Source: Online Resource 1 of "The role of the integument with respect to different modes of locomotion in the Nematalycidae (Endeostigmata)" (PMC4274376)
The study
The authors compare the body surface of several genera of worm-like, soil-dwelling mites by low-temperature scanning electron microscopy, and film live Osperalycus tenerphagus to learn how surface features are used in movement. Earlier work on locomotion in this family covered only the much longer genus Gordialycus.

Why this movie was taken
It records a live late-stage O. tenerphagus (adult or tritonymph) on a small chunk of silty clay loam from its native soil in Ohio. It was filmed through a stereomicroscope with a digital camcorder, in a single view. There is no stain or fluorescent marker: the mite is the pale, elongated body on brown soil. Adults are about 0.6 mm long and 0.04 mm wide. Legs I–II are near the front; legs III–IV are separated from them by a long stretch of body, and a long posterior region (opisthosoma) lies behind the genitalia. No scale bar, clock or frame interval is given; many frames are repeats.

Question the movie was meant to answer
How does this mite move over soil, and what do the different parts of its body do as it moves?

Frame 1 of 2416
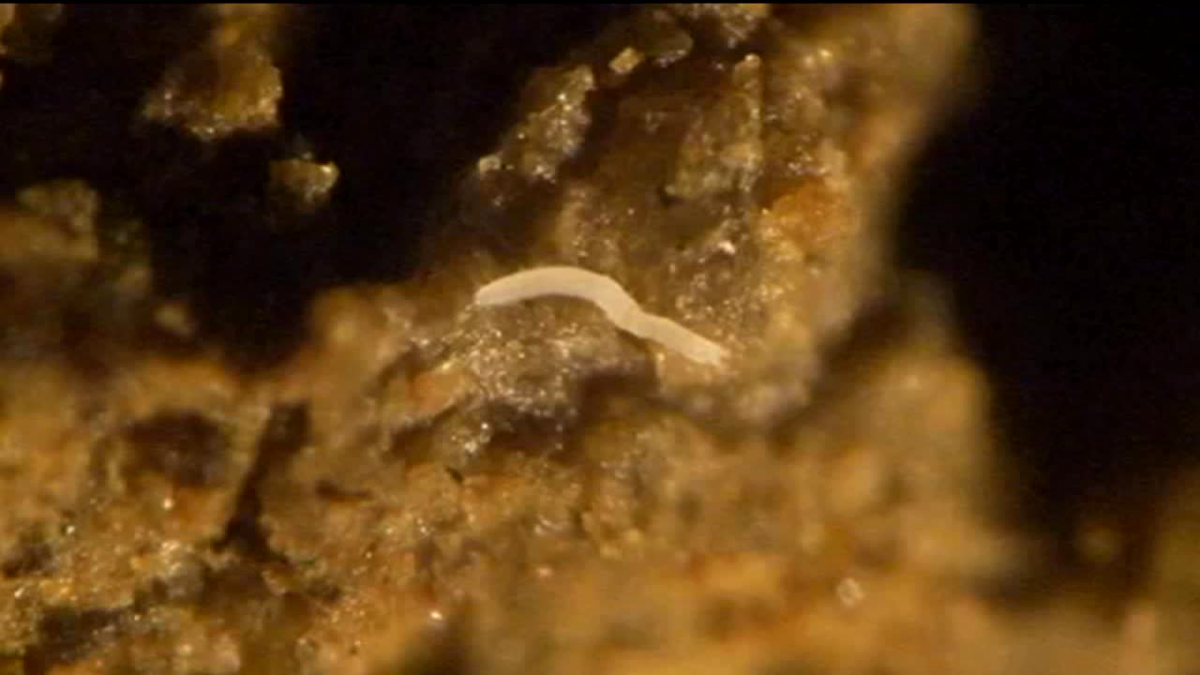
This is a mite built like a worm: a soft, elongated tube with four pairs of very short legs, two near the mouth and two much farther back, followed by a long opisthosoma. In soft-bodied arthropods generally, muscles pull against pressurised body fluid, so shortening one region can stiffen, widen or lengthen another. The flexible cuticle has to permit these shape changes while still gripping the substrate. Such a body suits the narrow pores between mineral grains, where long legs would be a hindrance. The movie asks how the work is shared: whether the legs do the stepping, whether the trunk stretches and contracts, and whether the opisthosoma pushes, anchors or is simply towed.

Here the mite lies exposed on the soil, its trunk bent over an uneven surface in a shallow S, which shows how readily the body wall flexes. One end carries small forked projections, probably legs I–II, making it the likely head; the opposite end is smooth and rounded, as expected of the opisthosoma. About 30% of the body length behind the head, the trunk narrows to two-thirds of its width. That is probably near legs III–IV and the genital region, so the body wall there may be constricted, though a fixed waist is also possible. A single frame cannot show whether the mite is advancing, so head direction and active regions remain to be tested.

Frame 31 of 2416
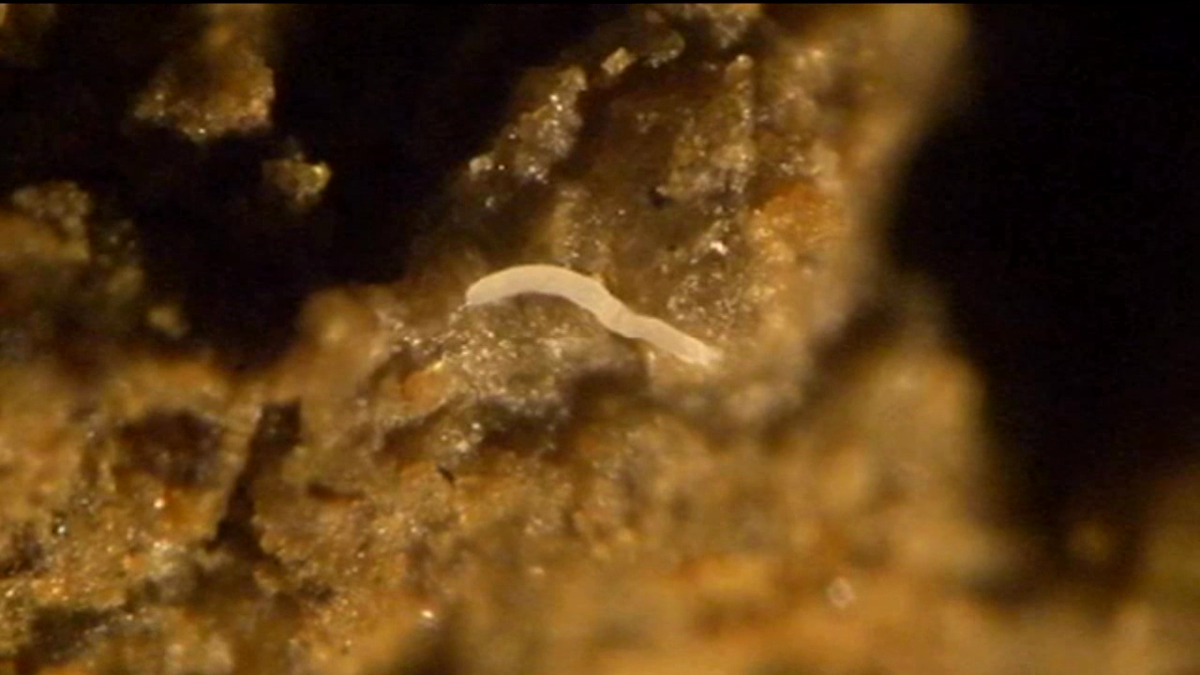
The mite sends a bend backward along its opisthosoma without travelling: once the slight drift of the scene is discounted, both ends keep their places on the soil. The trunk first bends more sharply just behind the waist, with the opisthosoma almost level. The sharpest part of the bend then shifts rearward by about a tenth of the body length, leaving a straighter slope behind the waist and a rounder arch farther back, and the blunt tip starts to turn down onto the soil.

Probably body-wall muscles on one side shorten in sequence from front to back and relax behind the bend, while internal fluid pressure keeps the tube from collapsing. A bend that passes backward presses successive parts of the opisthosoma against the ground, which could push the body forward where the soil gives a hold; here it yields no advance.

The waist stays narrow whether the bend beside it is sharp or gentle, so it is a separate, held constriction or a lasting feature rather than part of the bend. The forked end stays put and its projections are less distinct, so I cannot say whether the legs are stepping or gripping.

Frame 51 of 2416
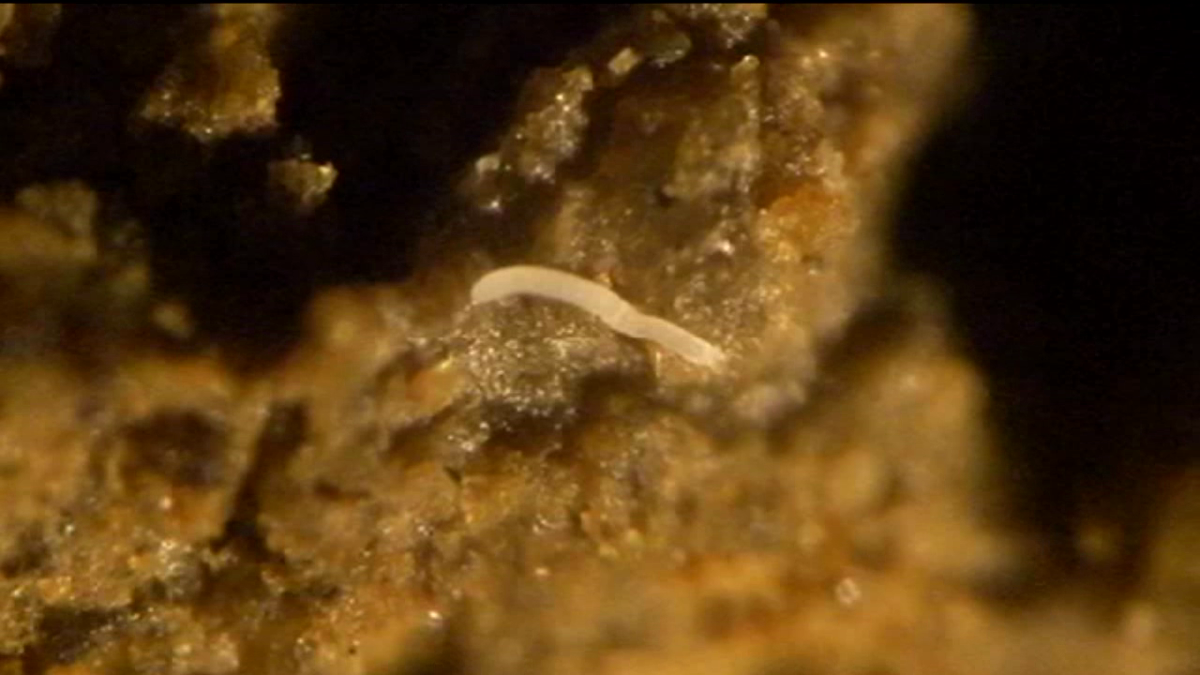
The bend finishes its passage to the rear: its sharpest part moves from the middle of the opisthosoma to near the blunt tip, which curls down onto the soil, while the trunk ahead of it straightens into a long, gentle slope. Both ends keep almost the same place relative to the grains. Bending muscles are therefore probably switched on progressively farther back, and those already passed are relaxing as internal fluid pressure straightens the tube.

A wave of bending that starts behind the waist and ends at the tip looks like a locomotor movement rather than a random change of posture, yet it has gained no ground. Either the rear contacts slip or the wave only resets the opisthosoma for the next pull.

The waist remains about two-thirds as wide as the trunk behind it even though the slope beside it is now straight, so the narrowing is not just a fold made by the bend. The tip's contact with the soil would fit a rear anchor, but it could equally be resting there. The small projections at the forked end are somewhat clearer, partly because focus has changed, and show no identifiable step.

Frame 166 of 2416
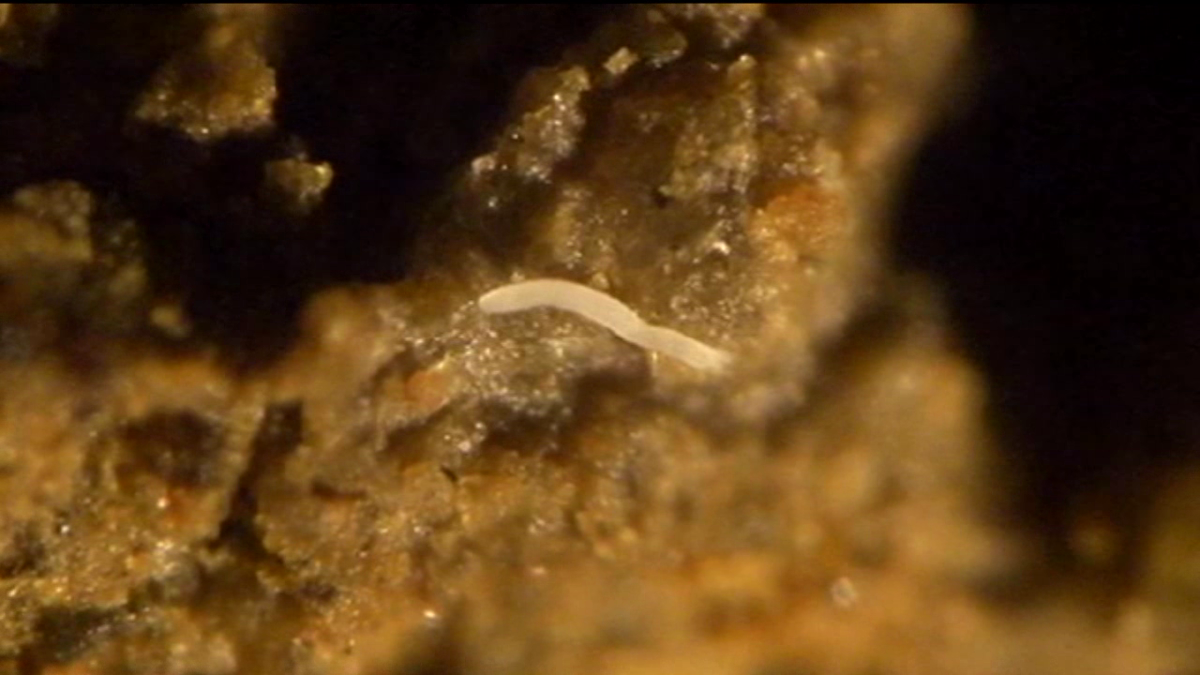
The mite now makes slight progress: against fixed soil grains its rear finishes about 4% and its head about 3% of body length farther toward the forked end, which strengthens the case that this is the head. The rear leads. The opisthosoma's tip uncurls and is drawn forward, the trunk becomes about 5% shorter, and a new steep bend forms just behind the waist. That bend then passes back along the opisthosoma, as in the first wave. After the body flattens, a second bend forms behind the waist and also passes backward, and the head creeps forward during these waves while the rear holds its gain.

This order fits a gather-and-extend cycle combined with rearward bending waves: lengthwise muscles probably shorten the trunk while the front holds, then successive stretches of the opisthosoma bear on the soil as fluid pressure extends the front. The short legs might supply the grip, but no step can be resolved. The tip's forward shift shows that the rear contact is not a permanent anchor.

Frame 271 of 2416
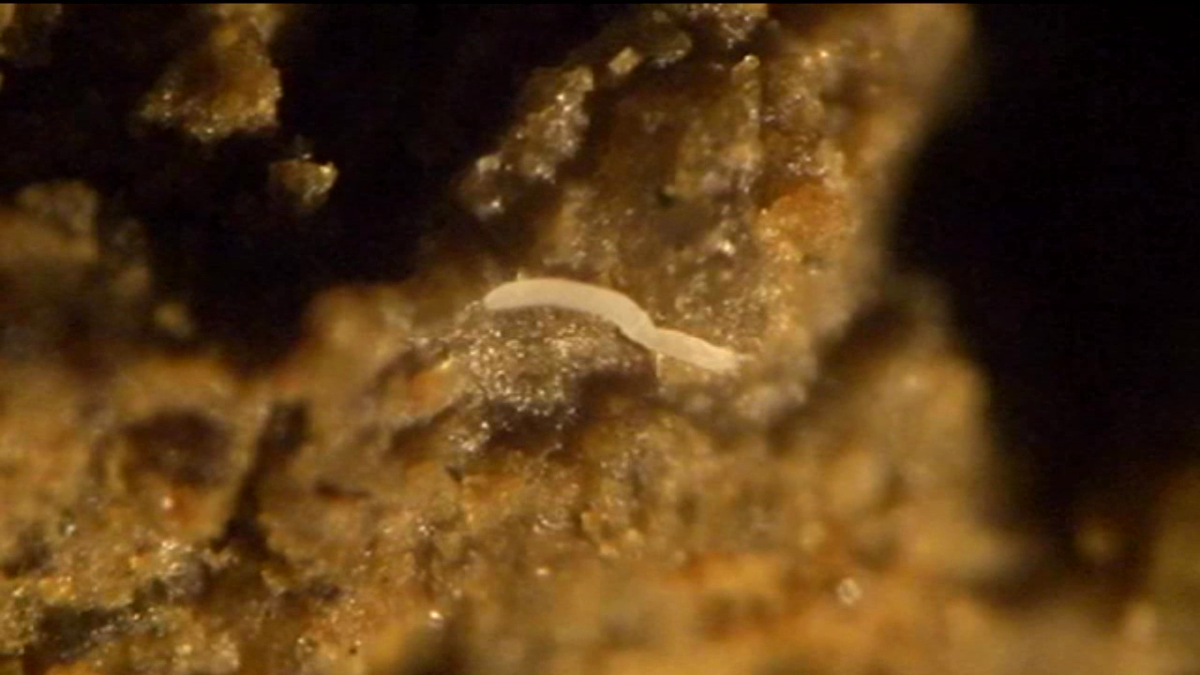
The mite mostly holds its posture and creeps slightly forward at the head, then bends again late in the interval. Relative to the soil, the opisthosoma's blunt tip stays where it was, with the arch parked about a third of the body length from the tip. The head end meanwhile gains about 2% of body length and the whole trunk lengthens by a similar amount, so the front is probably being eased outward by fluid pressure against a rear that does not slip. By the end the rear arch flattens and the steepest bend once more stands just behind the waist.

This is the starting posture of the earlier waves, so the region behind the waist is where bends repeatedly begin. Probably body-wall muscles shorten on one side there, while internal fluid pressure keeps the rest of the tube firm. The rear has not been drawn forward with it this time, so bending and rear advance are not rigidly coupled.

The waist stays constricted throughout. The projections at the head are clearer, partly through sharper focus; leg stepping remains unresolved.

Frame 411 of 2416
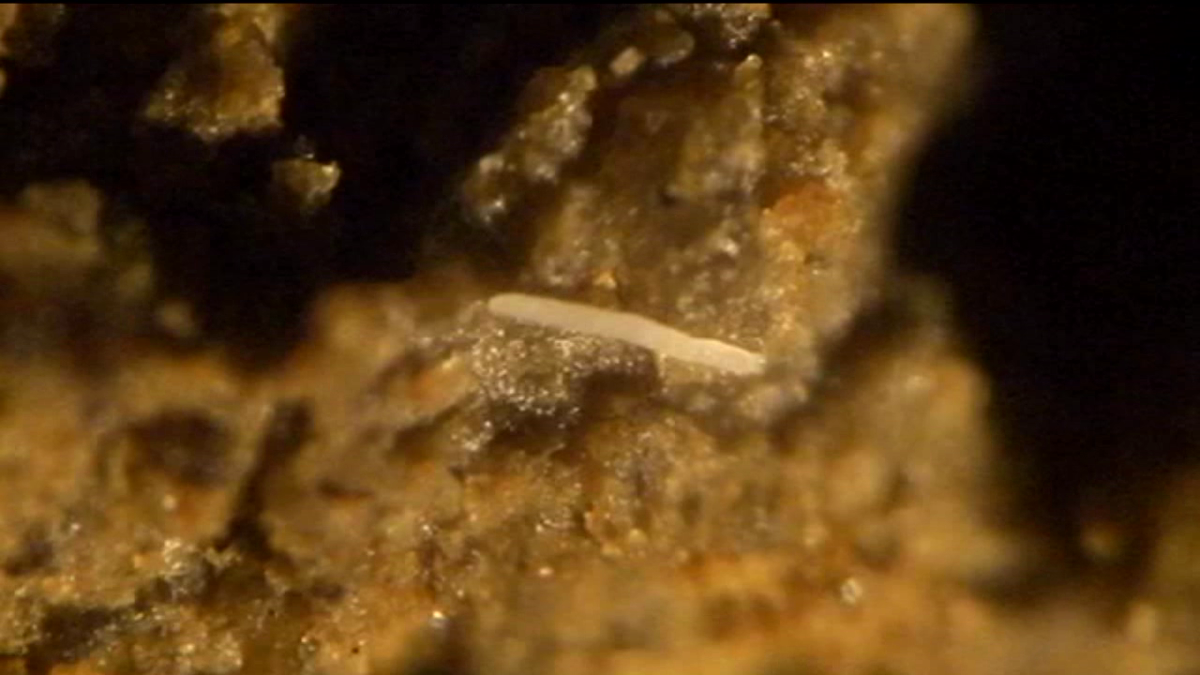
The mite is now extending: it holds its rear and pushes its front end forward by about a tenth of its body length. The bend behind the waist first steepens, then eases as the head jumps ahead by 7–8% within about 20 frames, while the opisthosoma's tip stays in place. The waist is carried forward together with the head, so the new length comes mainly from the opisthosoma behind it. Measured along its curve, the body also becomes 5–7% longer, so this is true elongation and not only unbending.

As the head moves, the constriction at the waist opens until that region is nearly as wide as the trunk beside it. The waist was therefore an actively held narrowing. Probably the muscles pinching this region and holding the bend relax together, and fluid pressure stretches the tube forward against a rear that resists slipping.

The bend then spreads back along the opisthosoma and fades until the body is nearly straight, with little further gain and no clear loss of length. The deep bend in the last note does look preparatory. The legs remain unresolved; whether the rear will now be drawn up is untested.

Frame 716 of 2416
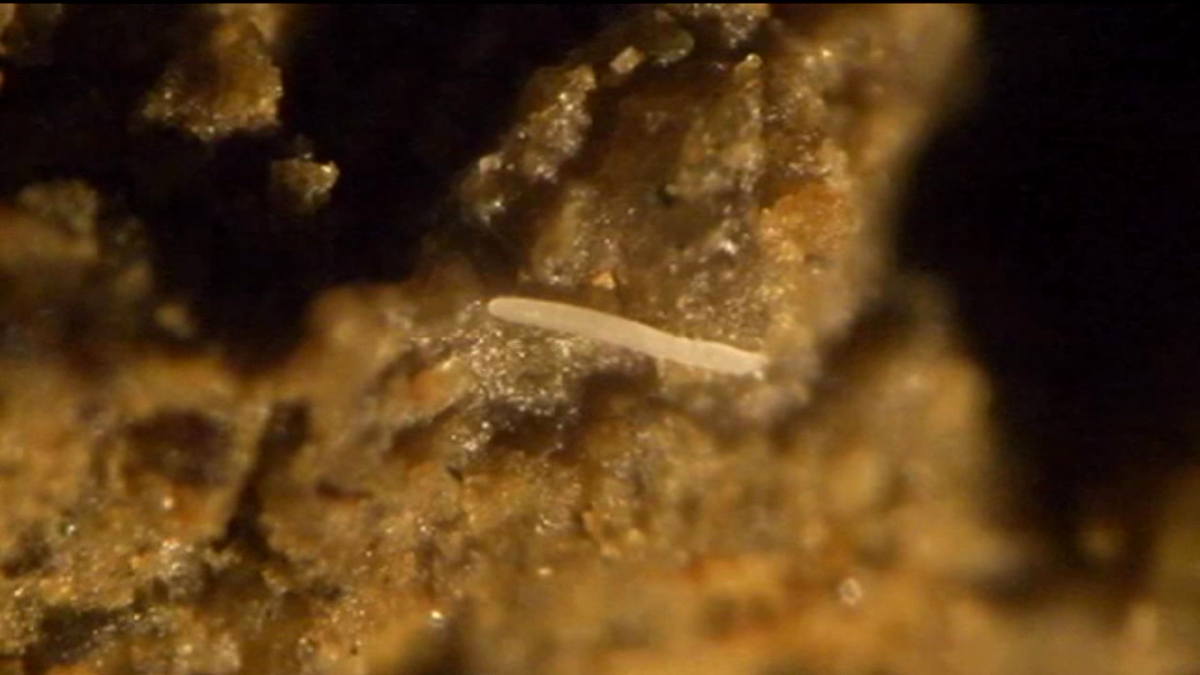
The mite flexes its trunk without travelling: the opisthosoma rises into an arch, flattens, bends slightly again and ends nearly straight, while both ends keep their places on the soil. The rear is therefore not drawn up after the previous extension, so gather and extend need not follow one another directly.

The first arch begins just behind the waist and moves back by about a fifth of the body length before it fades, so it is another rearward bending wave, again with no advance. Arching between two stationary ends needs extra length, and the body does become slightly longer along its curve before returning, probably as body-wall muscles work against internal fluid.

The head tip dips and lifts slightly against raised soil, perhaps probing or blocked by it, and a slender projection is now and then thrust ahead of the blunt front, probably a front leg. Tiny projections show near the former waist, about where legs III–IV should be, but no step is resolved.

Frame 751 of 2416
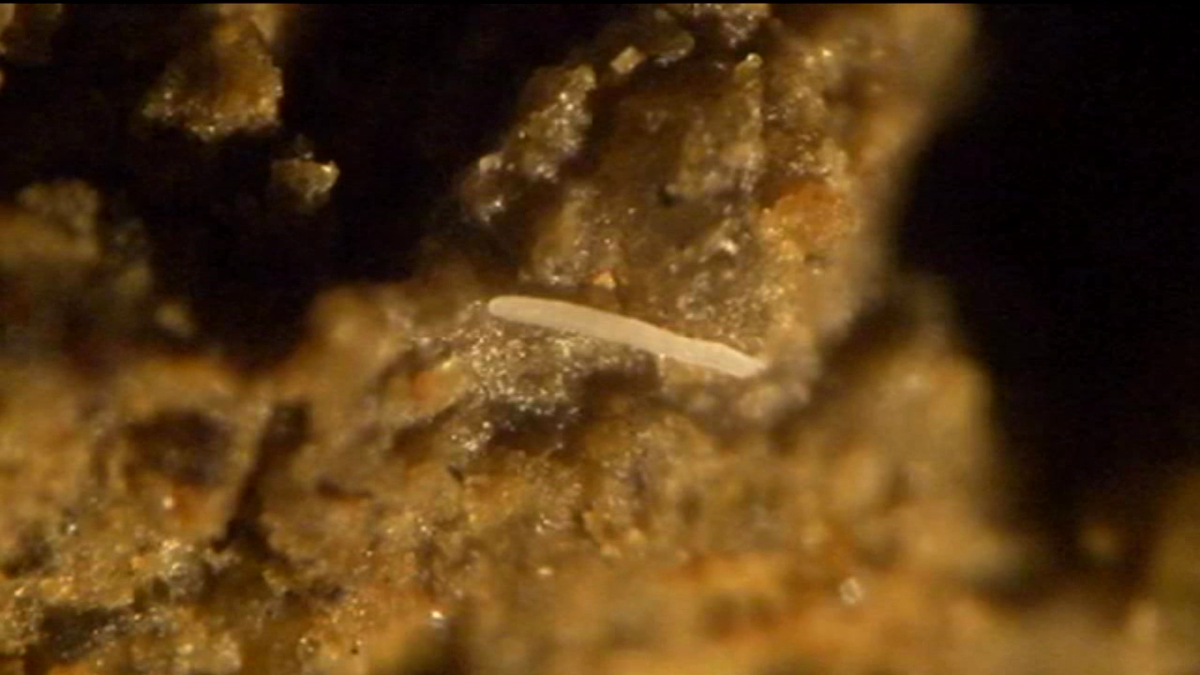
The mite keeps its rear and trunk almost still while its front end works at the soil, so this looks like local probing or aiming rather than travel. The opisthosoma's blunt tip stays at the same place on the soil, and the body behind the former waist remains nearly straight. Ahead of it, the front tilts slightly, and a thin projection is twice pushed out beyond the blunt front and drawn back; by the end the front looks smoother and more tapered.

The projection is probably a front leg feeling for a hold, with front-body muscles tipping the head while fluid pressure keeps the long trunk firm. Mouthparts could look similar at this size. The blunt front gains no clear ground and the rear is still not drawn up, so the pause after the earlier extension continues. Front appendages and rear can therefore act separately, and no complete leg step is resolved.

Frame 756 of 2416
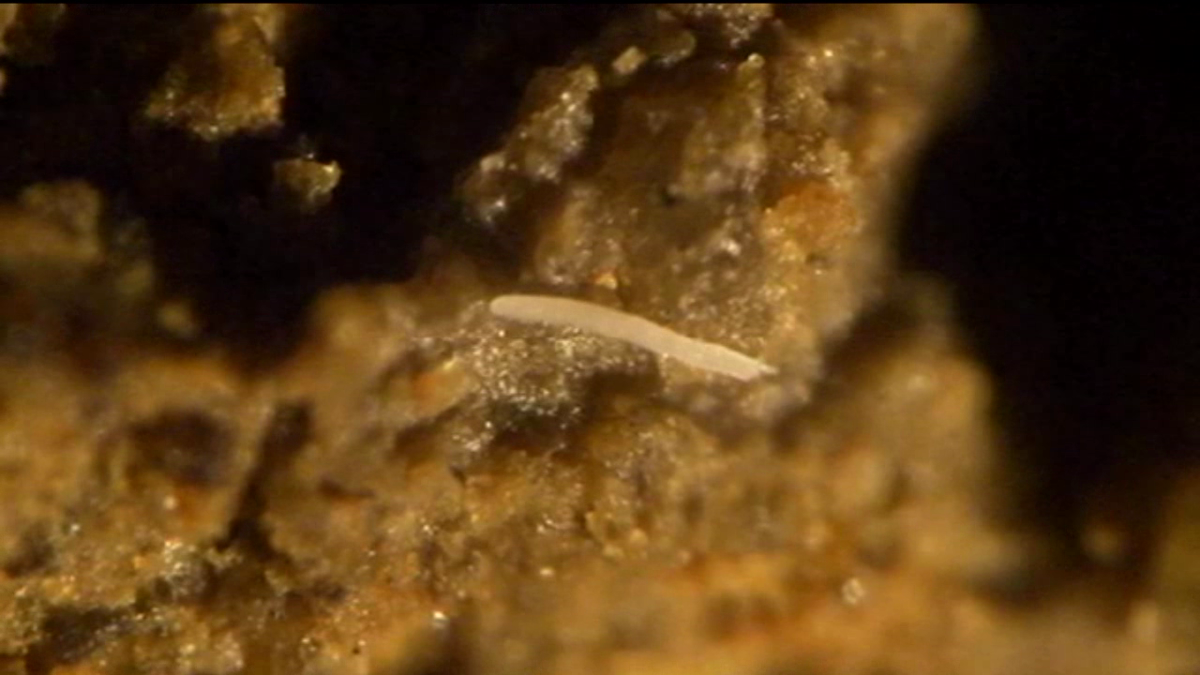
The mite makes a quick, short reach with the extreme front. A slender projection is thrust ahead over the soil, while the blunt body just behind it and the opisthosoma's rounded tip stay almost in place, so the body itself gains no more than about 1% of its length. The trunk also rises into a slightly stronger arch and the front tilts down.

The projection is probably a front leg reaching or feeling for a hold, as in the repeated reaches just before, though mouthparts could look similar. More bend between nearly stationary ends means the trunk has probably lengthened slightly, with internal fluid pressure holding it firm; a bend rotating into view could also account for this. The rear has still not been drawn up and no complete leg step is visible.

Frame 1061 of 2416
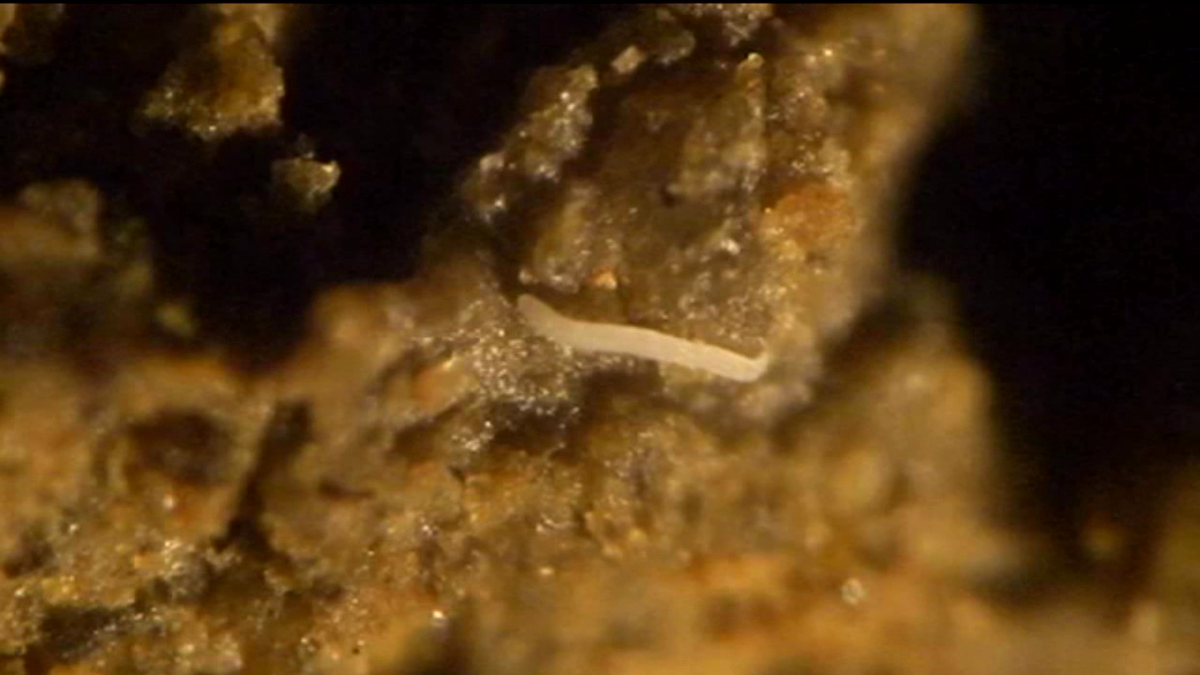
The mite finally releases its rear and draws it forward, supplying the gather missing since the earlier extension. For most of the interval the opisthosoma's blunt tip nearly holds its place while the trunk straightens and the front repeatedly lifts and dips, probably probing the raised soil. Then, late and comparatively quickly, the tip moves about a tenth of a body length toward the head, while the head end stays near the same grains.

The opisthosoma also reverses its curve: a sag forms in its front half and moves back, and the tip turns up off the soil. Muscles on the opposite side of the body wall are probably shortening, peeling the tip from its contact. Along its curve the body becomes roughly a tenth shorter, so lengthwise contraction probably does much of the pulling, though bending out of view could contribute.

Just as the rear comes forward, a pair of tiny projections stands up about 30% of the body length behind the head, where legs III–IV should be, and the front hooks sharply toward the same side. Both fit a body turned with its leg-bearing side up and the head flexed toward it. The hook might help hold the front during the gather, but grip and leg stepping remain unresolved.

